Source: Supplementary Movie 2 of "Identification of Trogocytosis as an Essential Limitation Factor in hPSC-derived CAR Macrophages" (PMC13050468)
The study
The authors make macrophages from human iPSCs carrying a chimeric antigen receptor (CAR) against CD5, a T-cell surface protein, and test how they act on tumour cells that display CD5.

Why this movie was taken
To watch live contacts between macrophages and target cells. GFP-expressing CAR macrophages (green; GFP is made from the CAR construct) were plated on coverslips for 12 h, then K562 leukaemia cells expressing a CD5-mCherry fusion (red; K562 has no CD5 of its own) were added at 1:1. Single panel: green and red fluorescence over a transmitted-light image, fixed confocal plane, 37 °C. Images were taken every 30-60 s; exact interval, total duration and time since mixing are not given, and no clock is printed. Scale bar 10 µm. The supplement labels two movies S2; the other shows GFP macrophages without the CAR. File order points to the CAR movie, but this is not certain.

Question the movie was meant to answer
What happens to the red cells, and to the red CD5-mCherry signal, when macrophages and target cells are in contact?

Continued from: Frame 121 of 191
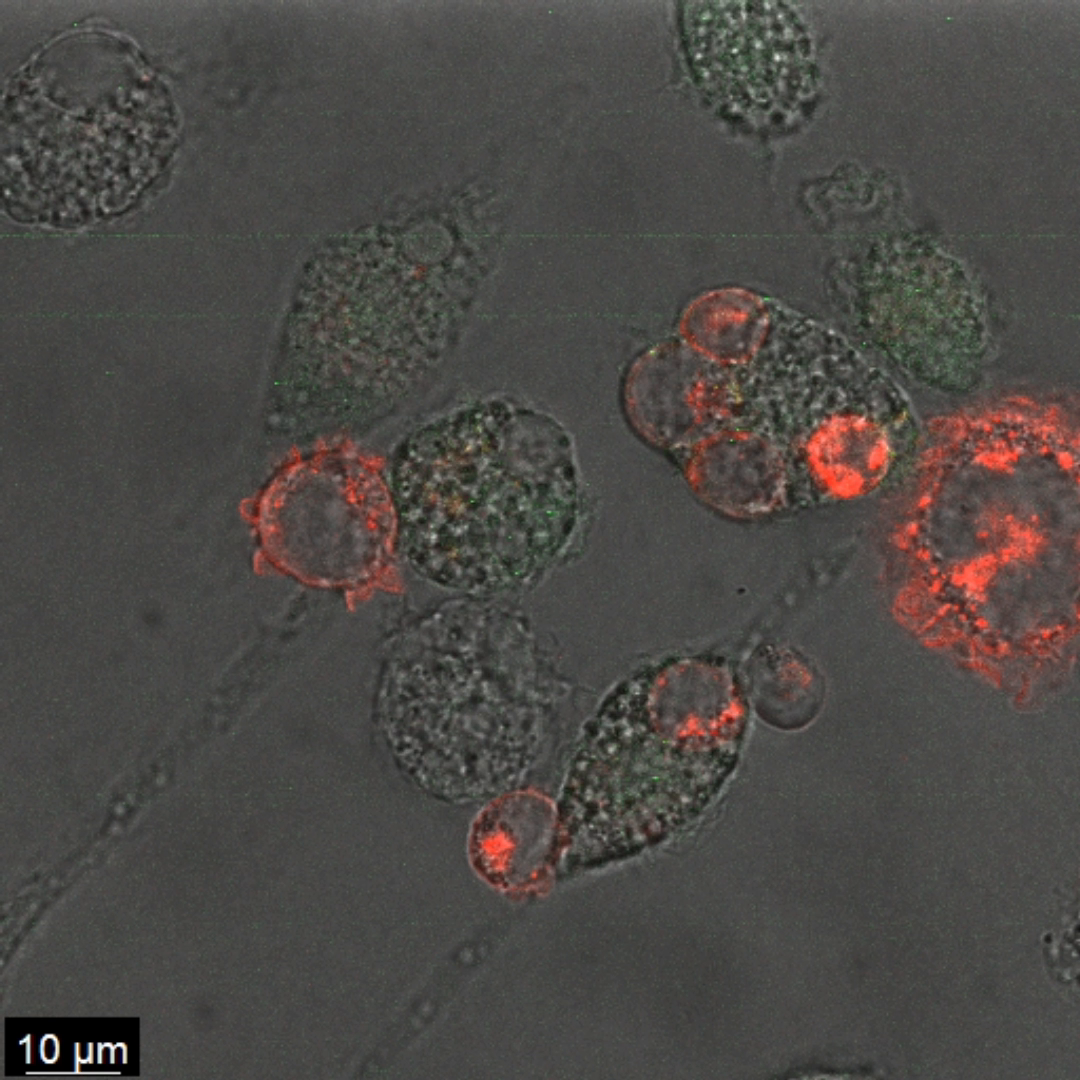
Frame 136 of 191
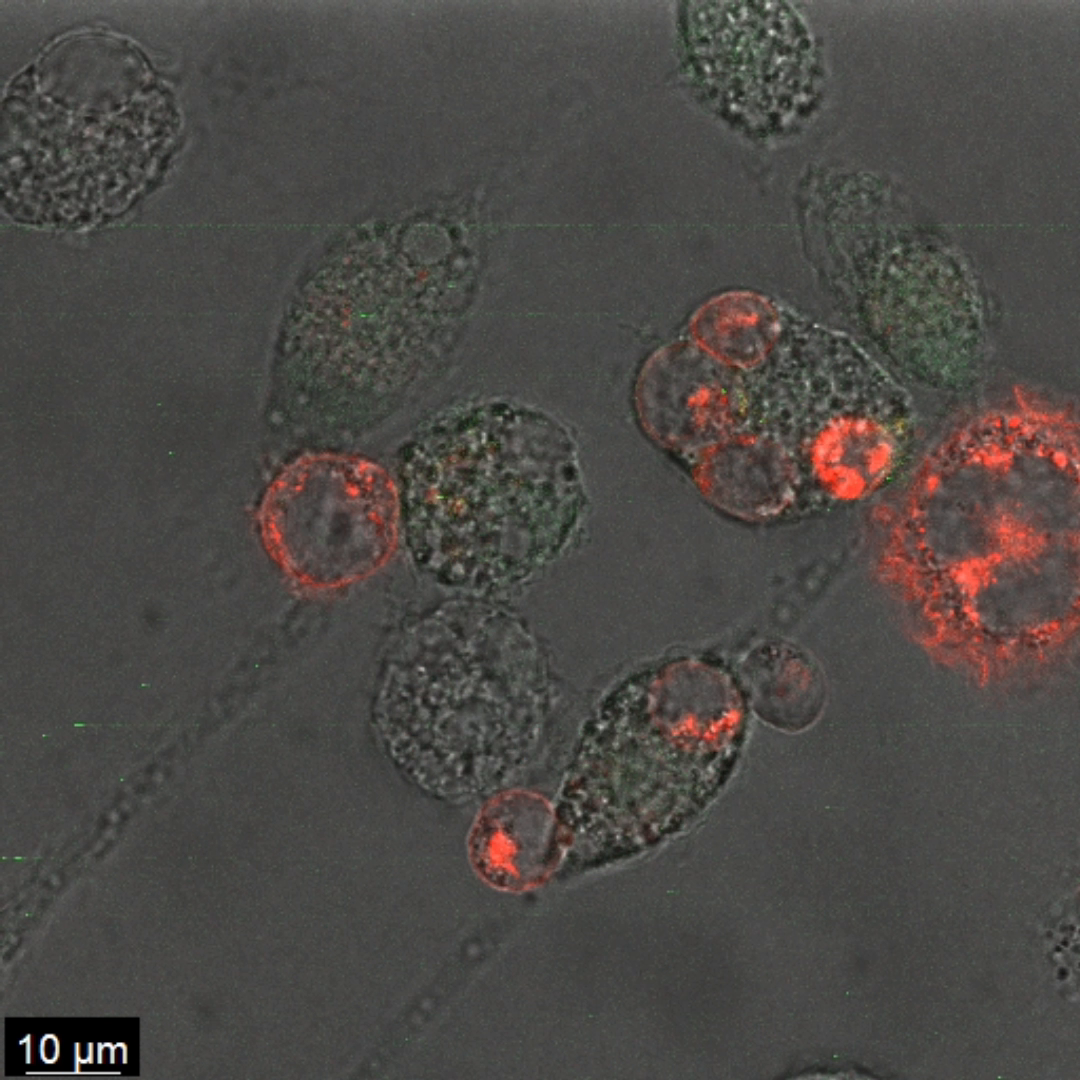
The held K562 cell has again withdrawn its surface folds and rounded up behind a smooth CD5-mCherry rim, still touching the puncta-containing macrophage. As it did the same before and then ruffled again, this looks like a reversible cortical cycle rather than progress toward being eaten. The macrophage shows no cup and no clear mCherry gain. The large K562 cell has replaced its coarse folds and loop with finer spikes, and the upper-right macrophage has spread its crumpled folds into a thin, smoother sheet.

The upper macrophage is moving its whole load. Its three dim bodies have advanced 0.6-0.9 µm in this step, while the cytoplasm, the bright body and the front edge advanced about 0.3-0.6 µm the same way. Since recording began the dim bodies have travelled 3-4 µm and the bright one about 2 µm, so the host is probably creeping forward while drawing in its loaded rear. Moving as a group suggests the targets are firmly held, but does not prove enclosure. The middle body's mCherry has condensed into a tighter patch.

The lower macrophage's lower attached body has lost its rim knobs, supporting a mobile, perhaps living surface. Its upper attached body has dimmed further, by about a fifth in this step, through loss or focus. The held bodies show no clear loss, so digestion remains undetected.

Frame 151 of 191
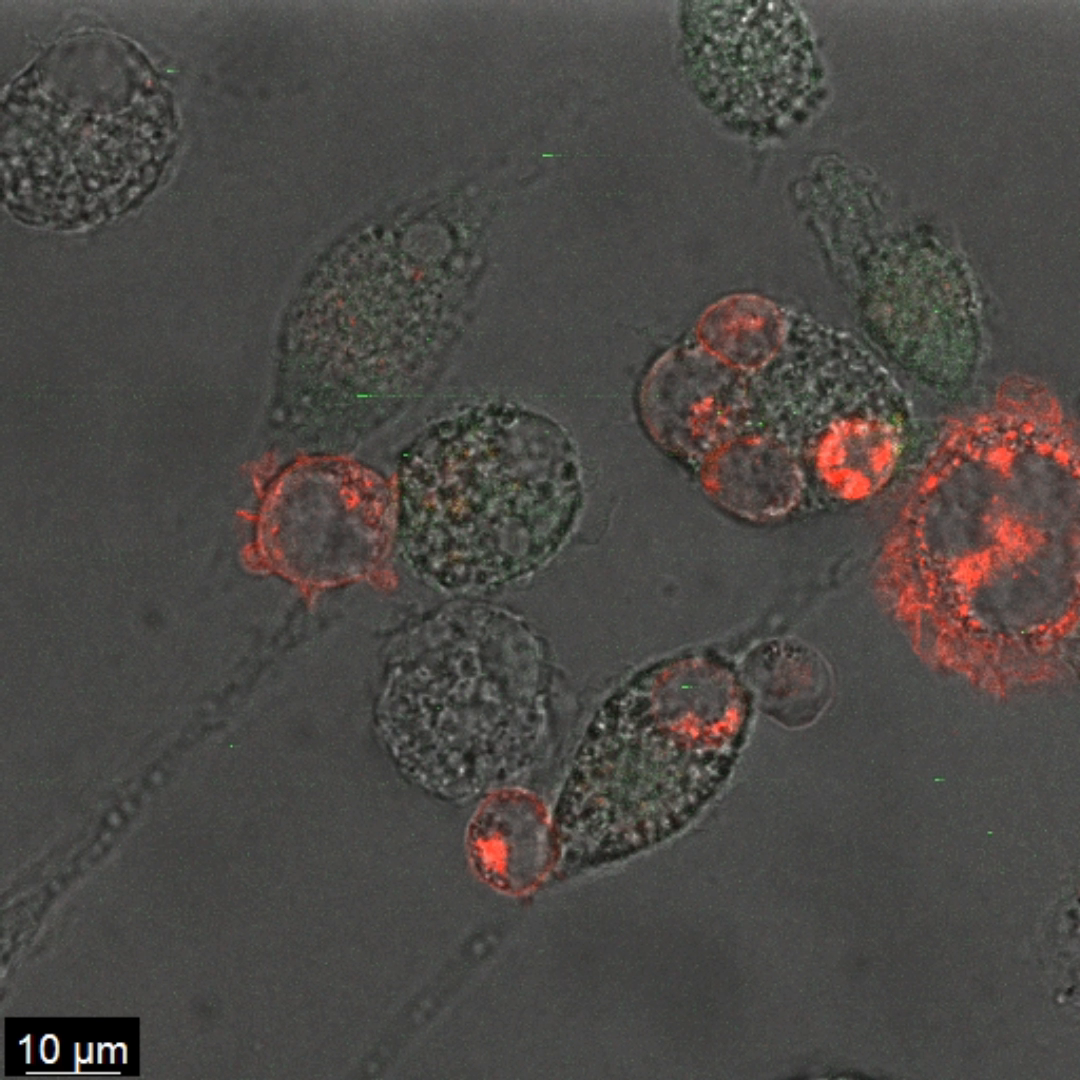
The held K562 cell has resumed ruffling, as expected from a living cell cycling its cortex. CD5-mCherry-positive spikes and knobs crown its free and lower sides, while its contact with the puncta-containing macrophage stays smooth. That macrophage puts out a thin membrane fringe on its opposite side, so its visible protrusion is not directed at the target; no cup or clear mCherry gain appears. The large K562 cell has swapped fine spikes for a rounded lobe and a broad, folded skirt.

In the upper macrophage, the middle body's condensed mCherry patch has loosened into smaller spots. Having gathered and spread within a few images, it probably reflects internal movement or a changed focal level rather than steady breakdown. The band with GFP and mCherry signal beside it has largely faded, so it was not a stable contact structure in this plane.

The lower macrophage's upper attached body is wider and its mCherry fainter still, consistent with a swelling, dying target, though tilt could contribute. The other bodies keep their signal, so digestion remains undetected.

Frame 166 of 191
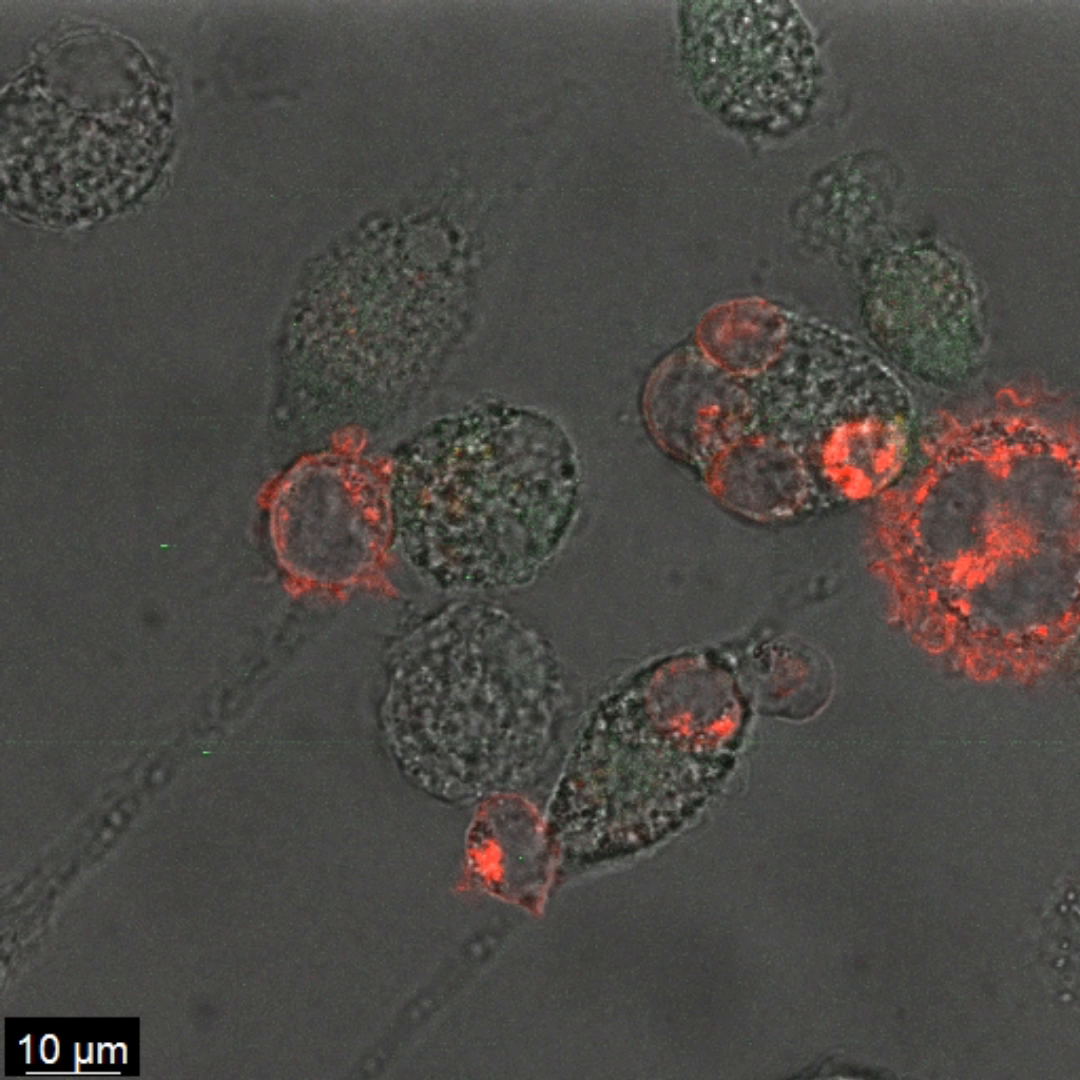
The small target attached at the lower end of the lower macrophage is now clearly reshaping its own surface. Its smooth, round CD5-mCherry rim has become angular, with a pointed corner and a small frill on the side away from the macrophage. Active protrusion like this suggests a living cell with a working actin cortex, still attached from outside; pulling by the macrophage could also help sharpen the corner. No cup surrounds it.

The held K562 cell has replaced its free-side spikes with a rounded bleb toward the macrophage above and folds near its contacts, without visible transfer of mCherry. The large K562 cell has withdrawn much of its skirt into curls and loops, and the upper-right macrophage has drawn its sheet into granular lobes.

In the upper macrophage, the middle body's mCherry patch is smaller, but the surrounding rims and the bright body persist. The lower macrophage's upper attached body again shows a faint mCherry core, so its earlier fading was not steady loss. Digestion remains undetected.

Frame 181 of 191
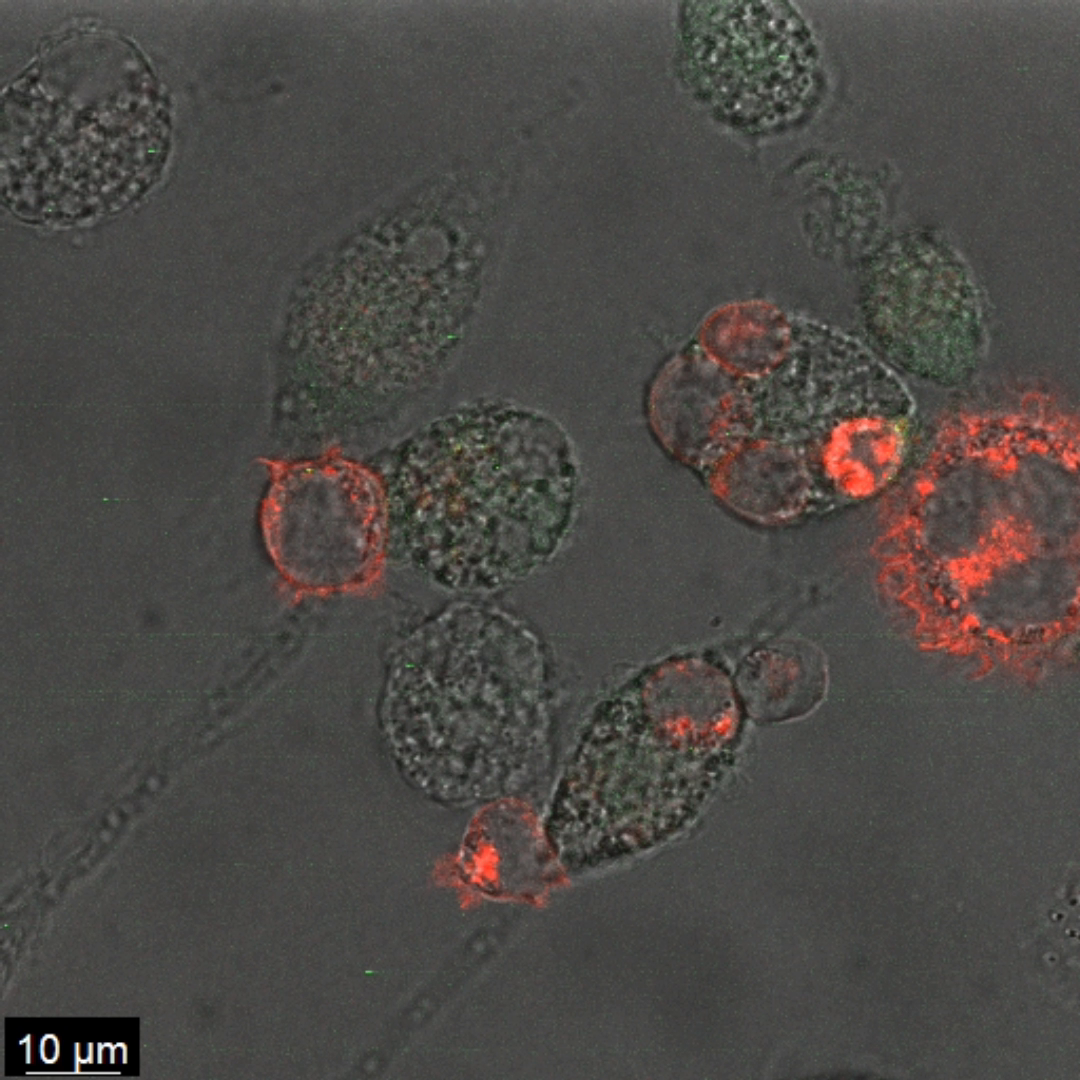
The small target at the lower end of the lower macrophage is now ruffling vigorously, so it is very probably a living cell attached from outside. CD5-mCherry-rich frills have spread from both of its lower corners, the larger on the side away from the macrophage. Pulling by the macrophage alone would not explain that, whereas actin-driven protrusion would. This target is only about 9-11 µm across without its frills, so small size alone does not mark a body as engulfed or dying. By contrast, the pale body at the macrophage's other end stays frill-free with a faint core, though its outline is slightly angular, still consistent with a dying target.

The held K562 cell has swapped its bleb for pointed spikes and remains uncupped, and the large one has turned its curls into spikier folds.

In the upper macrophage, the middle body's mCherry patch has scattered into small spots along its inner side, as it did before. The bright body keeps its signal, so digestion remains undetected.

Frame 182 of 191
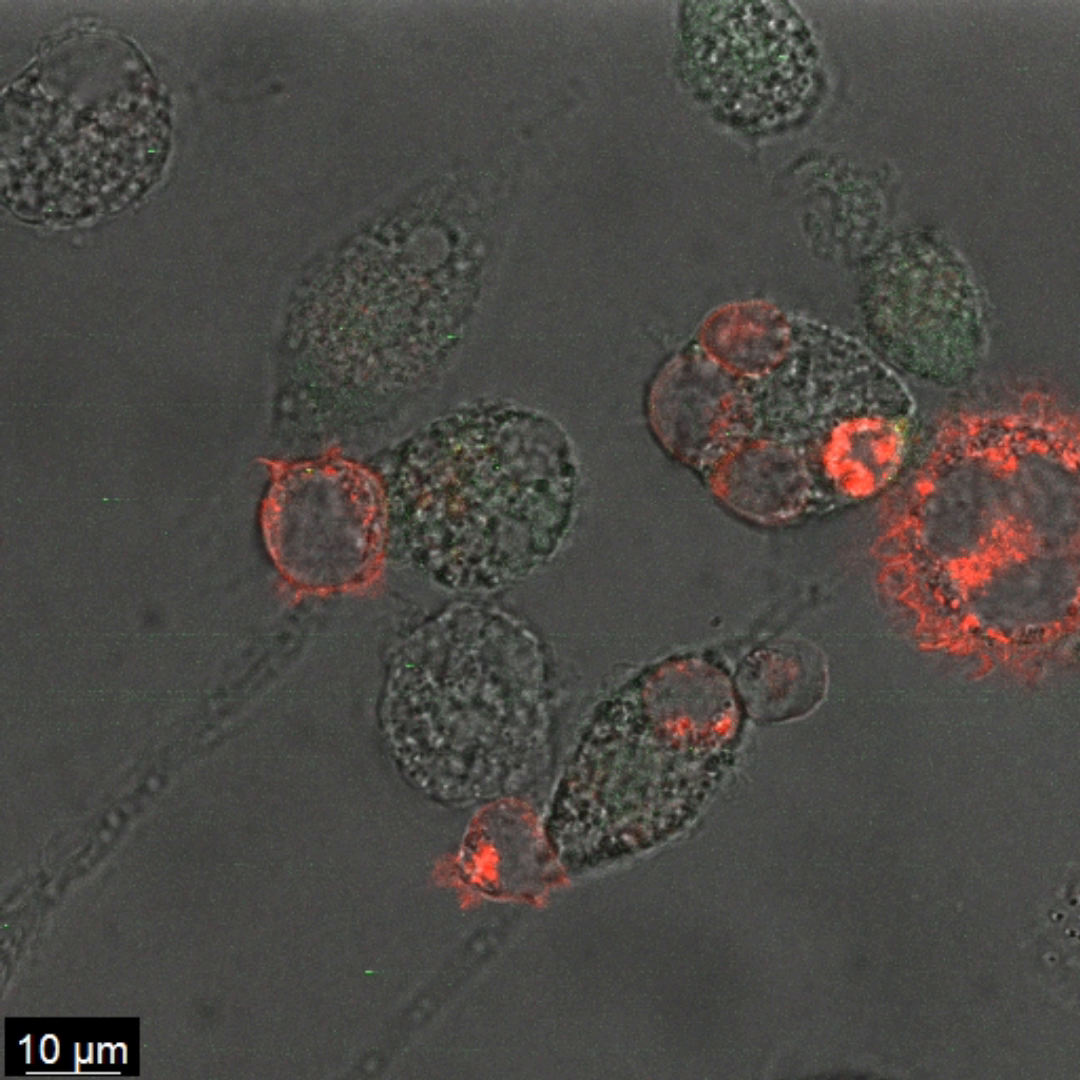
The cells take no new step here: every CD5-mCherry frill, patch and rim matches the previous frame, as expected if this repeats the image that arrived at frame 181. It says nothing about stalled uptake or digestion.

The held view does suggest that the upper macrophage's brightest body is enclosed more fully than its three bulging companions. A small zone with GFP and mCherry signal lies along its outer side, between it and the host's edge. This could be a thin layer of macrophage cytoplasm stretched over the target, although signal overlap above or below the plane could look the same.

The large K562 cell, about 32 µm tall including its ruffles, has two dark, probably nuclear regions separated by mCherry-rich stores. It may be binucleate or have a lobed nucleus, and its size could make whole engulfment harder.

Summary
CAR macrophages meet K562 cells carrying CD5-mCherry, which marks the target's surface and probably its internal membrane stores. When recording starts (frame 1), one macrophage already holds four targets and a second appears to contain one, with another attached at each end. The uptake itself therefore happened earlier.

The file repeats each acquired image for 15 frames. The 191 frames thus hold 13 images, spanning roughly 6-12 min if each step took 30-60 s.

In that time the outside targets behave as living cells. The K562 cell held by the puncta-containing macrophage loses its bleb (16), ruffles, rounds up (106, 136) and ruffles again (151-182), never meeting a visible cup. A strand about 3 µm long along its neighbour appears at 106 and is gone by 121. The small target at the lower macrophage's lower end dims (31-46), brightens again (61), turns angular (166), then frilled (181); the dimming was therefore probably focus or rotation. Bodies in the macrophages keep smooth rims while their mCherry patches rearrange. No new engulfment, release or complete digestion occurs.

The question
The movie answers partly. It shows that macrophages hold, and probably enclose, CD5-mCherry targets: frames 1, 45, 76, 136 and 182 show one target apparently inside the lower macrophage and four held by the upper one. It does not show how they entered.

The mCherry persists in these bodies and shifts between patches. The bright body's in-plane signal changes by less than 10%, though its brightest parts are clipped; the enclosed body falls about 15-20% only at the end. The pale attached body dims by about half between 91 and 151, then partly recovers. None of this shows digestion, nor excludes it, because mCherry can keep its fluorescence in lysosomes (PMC3931630) and the recording is short.

Transfer is not demonstrated: the strand at 106 left no detectable fragment, and the neighbour's mCherry does not rise. Its puncta, positive in both channels, could be autofluorescent, but an untouched macrophage here and those I checked in the probable no-CAR movie lack them, so earlier uptake is plausible. In that movie targets touch macrophages and ruffle too, but I saw none inside. This fits a CAR effect, yet the comparison is one field each, its targets are dimmer and file identity is inferred, so it does not prove one.

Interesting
The upper macrophage's three dim targets move about 5 µm toward its opposite end between frames 1 and 182. The bright target and host cytoplasm move about 3 µm the same way, the host's front 1-2 µm, and most neighbours about 1 µm or less. The host is probably creeping forward and contracting its loaded end, carrying the targets as firmly held cargo. The space between the bright target and the large K562 cell's ruffles narrows from about 5 to 2.5 µm. I am confident of the movement, less so of enclosure. Z-stacks with a macrophage membrane dye and an outside-only anti-CD5 stain would test this.

Outside targets ruffle, but the held bodies in the upper macrophage stay smooth, and the small attached target starts ruffling only late. Enclosure may suppress a target's cortex, or those targets may be dying. The contrast is clear, the cause uncertain. F-actin and viability reporters in the targets could separate these.

The brightest body's mCherry appears to change from a ring around a large dark space (1) to a mesh with several smaller gaps (136, 182), while its diameter falls from about 9.5 to 9 µm. This could be early internal breakdown, rotation or a focus change; my confidence is low. Longer z-stacks with a nuclear marker and a lysosomal pH dye would distinguish them.

